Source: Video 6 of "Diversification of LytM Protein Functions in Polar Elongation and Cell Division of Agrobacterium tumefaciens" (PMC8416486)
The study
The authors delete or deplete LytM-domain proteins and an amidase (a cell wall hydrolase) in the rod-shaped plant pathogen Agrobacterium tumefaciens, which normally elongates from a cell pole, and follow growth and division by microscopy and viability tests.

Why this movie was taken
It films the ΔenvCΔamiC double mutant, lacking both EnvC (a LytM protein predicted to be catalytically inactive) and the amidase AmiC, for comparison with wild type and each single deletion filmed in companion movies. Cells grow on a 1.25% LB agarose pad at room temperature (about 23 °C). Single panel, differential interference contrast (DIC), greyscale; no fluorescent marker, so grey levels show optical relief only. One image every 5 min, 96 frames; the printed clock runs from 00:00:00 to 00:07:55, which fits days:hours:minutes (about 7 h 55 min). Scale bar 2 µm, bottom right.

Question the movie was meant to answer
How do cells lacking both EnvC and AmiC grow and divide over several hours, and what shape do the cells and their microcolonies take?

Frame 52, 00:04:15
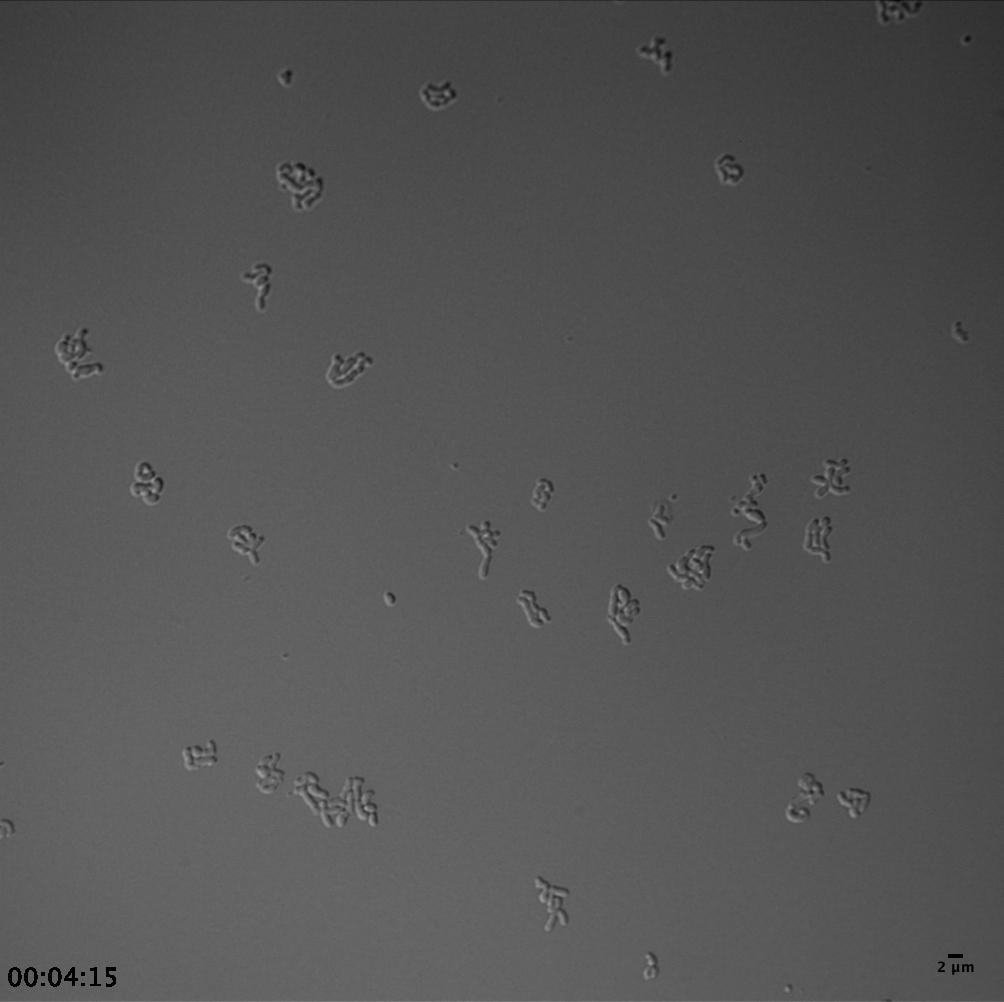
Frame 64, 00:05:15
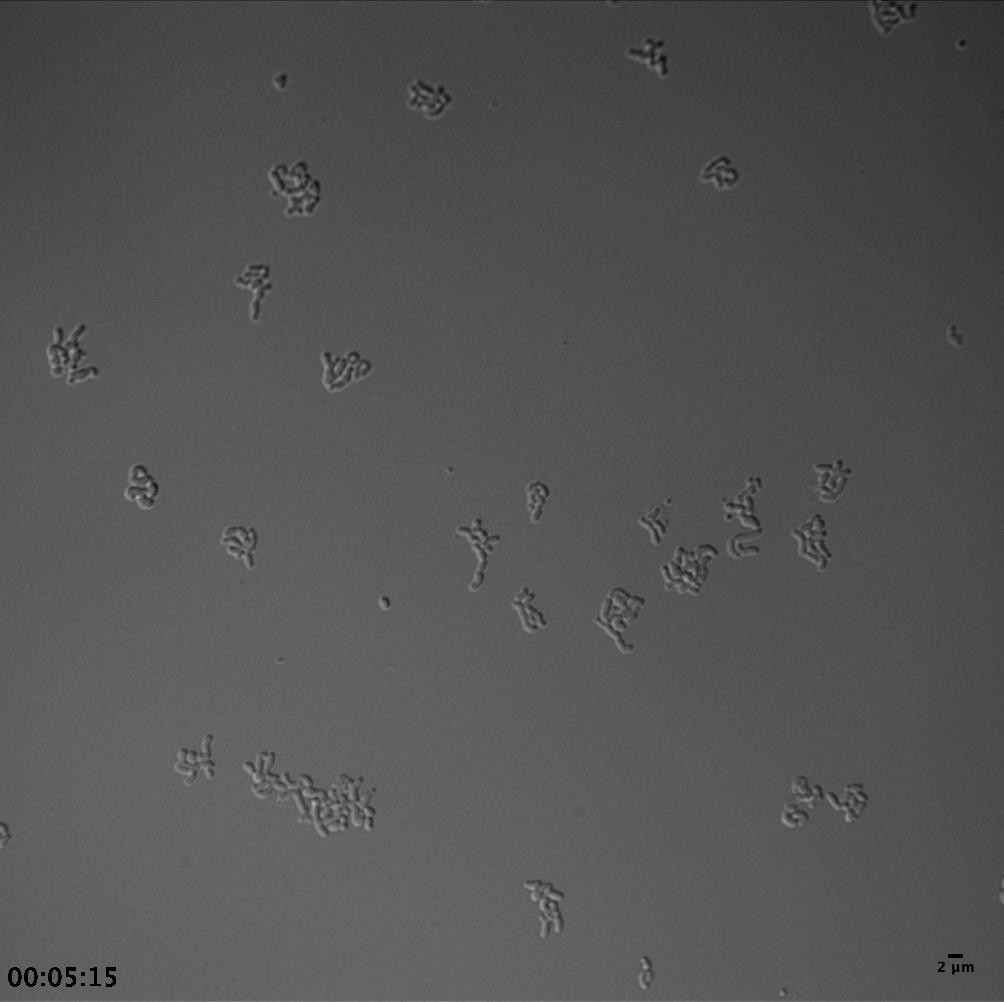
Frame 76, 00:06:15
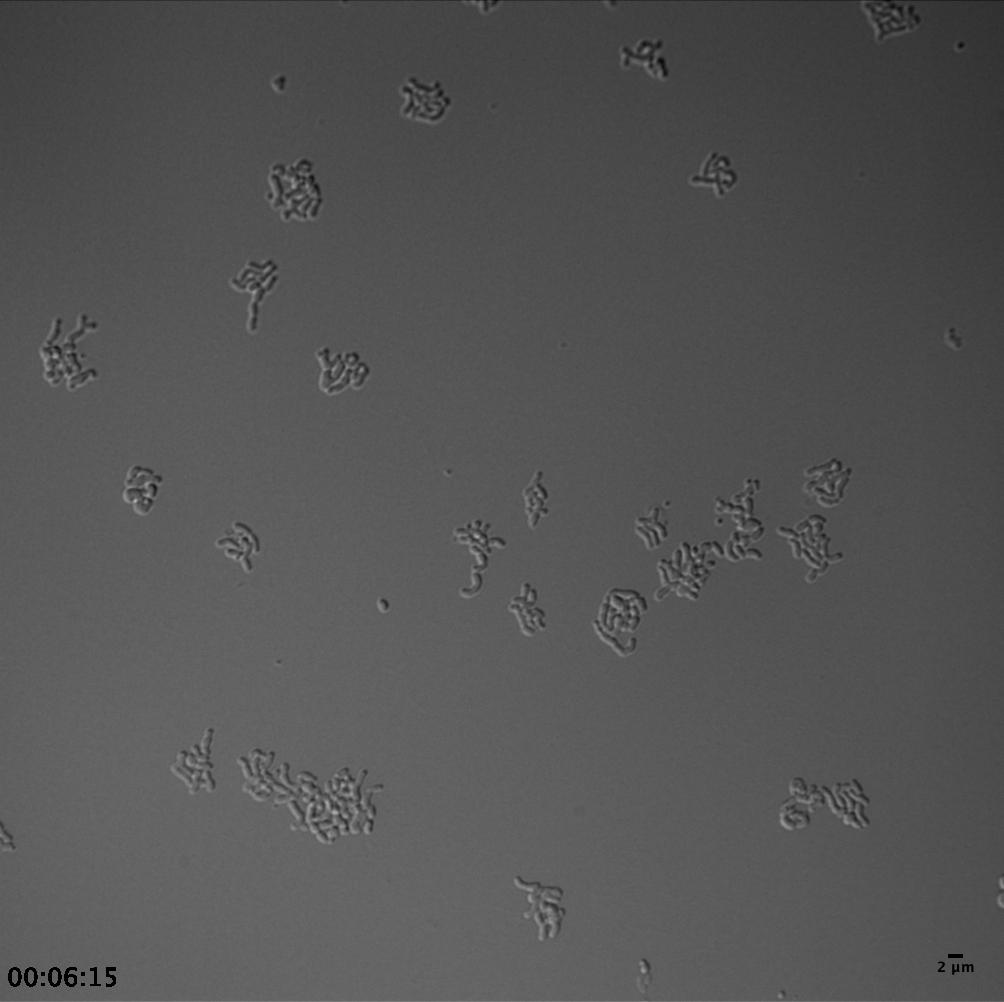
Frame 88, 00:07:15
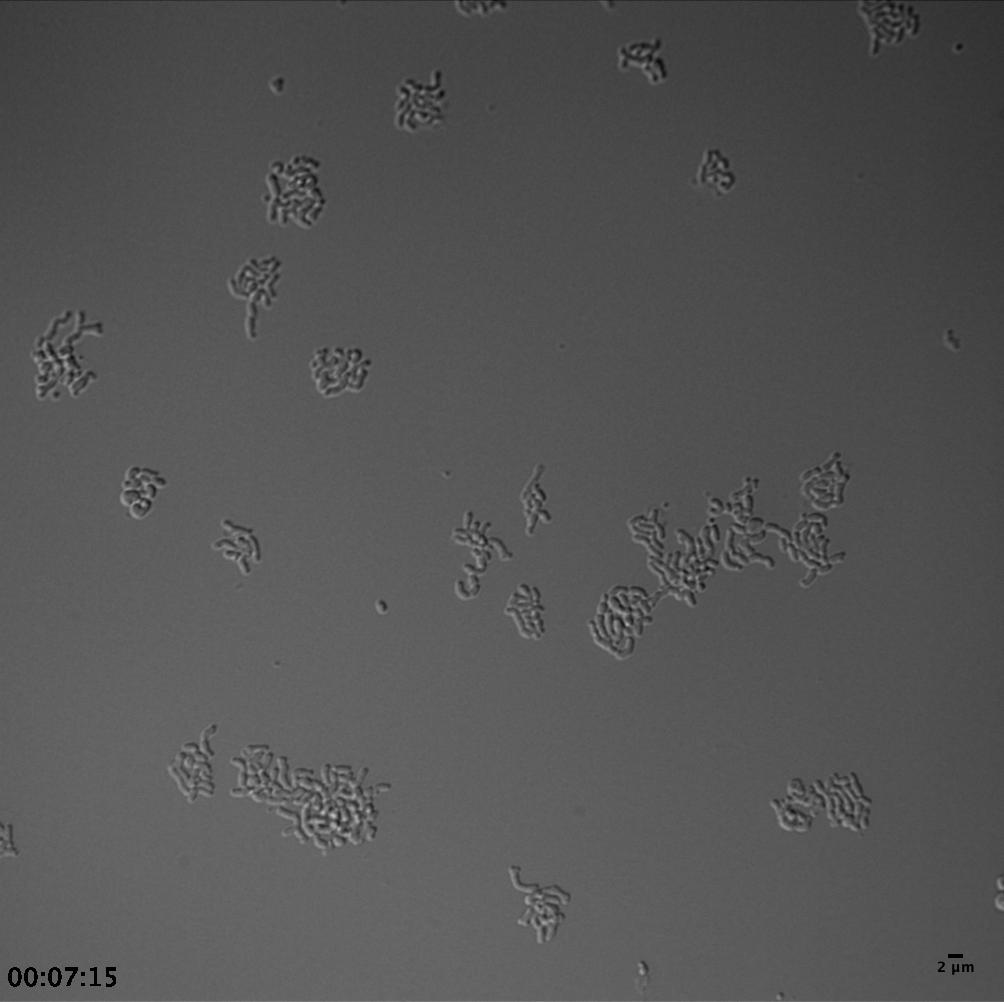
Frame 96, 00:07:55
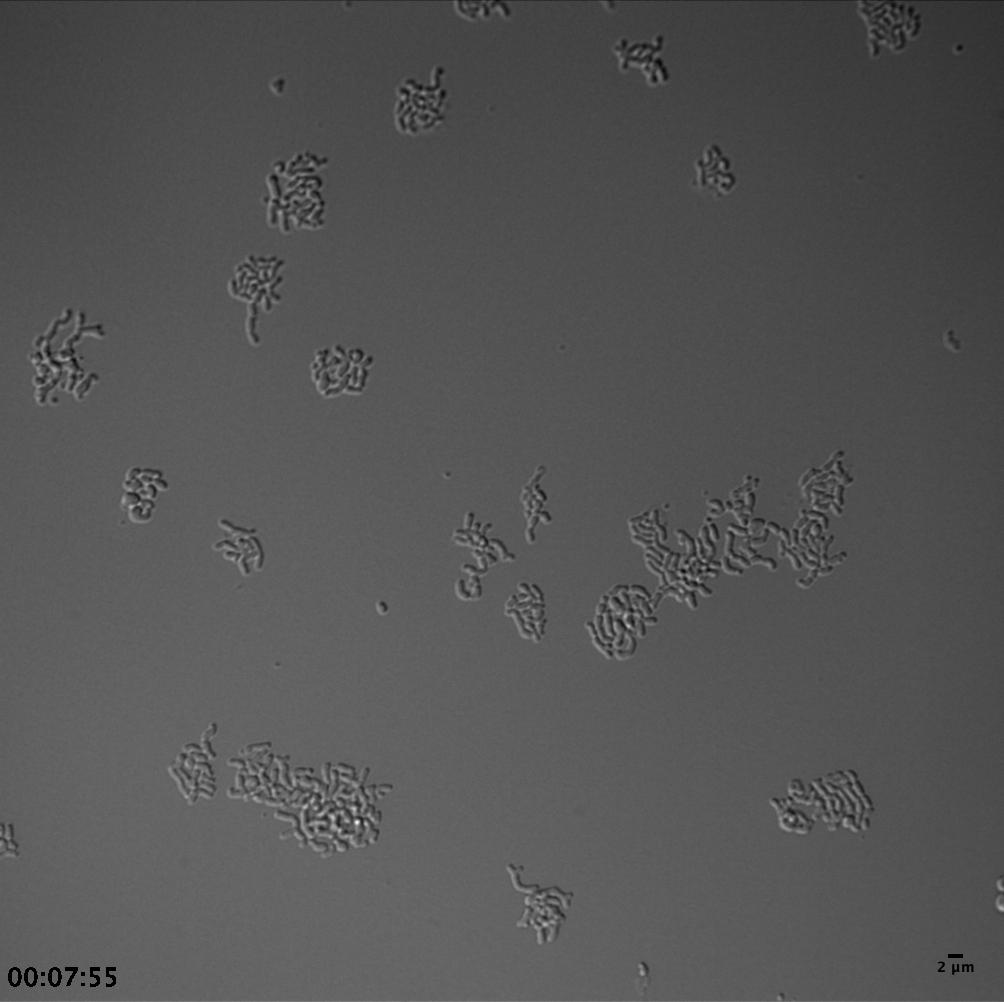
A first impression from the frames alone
A growing pole splits in two, and one daughter pole then appears to split again. Seen: an elongating arm broadens at its tip at about 00:05:50, two tips diverge and both lengthen, and the right branch later forks at its own tip. Established: Agrobacterium elongates from one pole, and loss of the pole organiser PopZ also splits growth poles (cited in the notes). Inference: losing EnvC and AmiC, directly or through altered wall turnover, lets one polar growth zone resolve into two, and the instability carries over to a newly formed pole. This is more informative than the branched founders, because the fork forms during filming. The second fork is small and less certain.

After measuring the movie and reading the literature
A bacterial growth tip splits into two
In a film of Agrobacterium cells lacking two cell-wall proteins, single cell tips were seen to split into two growing tips in 3 of 7 small colonies followed closely; whether the missing proteins cause it was not shown.

Two tests the causal claim needs could not be run: there is no growth-zone or membrane label, and no complemented strain on film. A third came out against my own earlier reading. What follows is about shape.

The reported fork is real. An isolated arm buds from the far-left cluster at frame 44 and extends about 1.1 µm by frame 57. Its tip is almost still for 50 minutes while a constriction appears at the arm's other end, then moves from frame 68, widens at 70-71 and is double at 72-73. The tips separate from 0.9 to 2.7 µm by frame 82 and then both stop. No constriction precedes the fork at its base. The second fork is a two-lobed tip whose saddle reaches only twice background noise by the last frame.

It is not a single accident. In this movie 3 of 7 closely followed clusters show tip forks, four events in all, and 1 of 8 ΔenvC clusters does. None was found in 7 wild-type or about 17 ΔamiC clusters, the latter sampled coarsely. The wild-type contrast is not significant at these numbers, and the ΔamiC count speaks against AmiC loss alone being enough. Wild type also made one side branch at a mid-cell constriction, so a Y shape by itself proves nothing.

One tip becoming two in a single cell is the best reading (about 85% for the first fork). Cause by loss of EnvC and AmiC is untested (about 45%). The paper reports that daughters in these mutants often regrow from the old pole, and the target cell's pause and restart fits that. But this timing is seen in 1 of 5 forks: one other arm lengthened steadily until it forked, the ΔenvC tip showed no similar pause, and two could not be scored. I therefore drop it as a general route. Instability passed to a new pole is not shown.

The paper names tip splitting only for DipM depletion (Fig. 5E,F). Its growth-site classes (Fig. 4F) and shape analysis (Supplementary Fig. 5) have no tip-split category for these mutants. The process is known: growth poles of ΔpopZ Agrobacterium bifurcate, extend, and split again. What is left as new is its occurrence in these two strains. Sequential wall labels with a membrane dye, counted per pole in all four strains, would settle mechanism and cause.

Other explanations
1) Septum at the fork, two daughters growing at an angle (about 10%). For: wild type Video 1 frames 20-30 and ΔamiC Video 5 frames 20-32 make Y-like shapes this way. Against: there a mid-cell constriction comes first. The needed membrane or septum label was not filmed. 2) Side bud just behind the pole rather than even bisection: about 25% for the first fork, higher for the second and for the x 505, y 555 fork, where one lobe leads. 3) Two overlapping cells (<3%): the arm is isolated on agarose. 4) DIC, focus or compression artefact: <2% first fork, about 15% for the depth of the second. 5) Splitting from general envelope stress, suppressors or normal variation rather than the deletions: open, about half. Low LB viability and easy suppressors are reported for ΔenvC, and the wild-type count is too small to exclude variation.

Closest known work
PMC5686542 (passages opened), nearest: in ΔpopZ Agrobacterium the growth pole bifurcates, both tips elongate and stop as the cell divides, giving a Y-shaped sibling whose pole splits again; it also describes ΔpodJ pole splitting. Same sequence; different gene. Left as new: tip forks in ΔenvCΔamiC (3 of 7 clusters) and ΔenvC (1 of 8), with no cause shown. PMC7822825 (passages opened): S. meliloti amiC puts RgsS at the former growing pole in 26% of cells, second focus in 0.5-1.5%; no pole splitting found by word search. PMC8416486 (source, opened): tip splitting on DipM depletion, old-pole growth in these mutants. Howell 2019 (FtsZ depletion tip splitting) known only as cited by the source. PMC7327166, PMC5553026, PMC5900048: abstracts in search results only.

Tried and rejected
Stall-then-restart as the general route to forking: looked for in the other forks, absent in two, not scoreable in two. Automatic tip tracks in a check locked onto the arm body instead of the tip for both arms, so those two were judged from the picture sheets; the founder edge track there includes stage drift and was not used. Septum-first opening, drift, splice and overlap: not supported. A trunk septum under the fork late in the film: darkening in frames 88-96, but width profiles too noisy. A check left-branch track jumped to the right branch; redone in a check. Fork rate per pole or generation: not attempted, colonies crowd; several crops in checks missed cells.

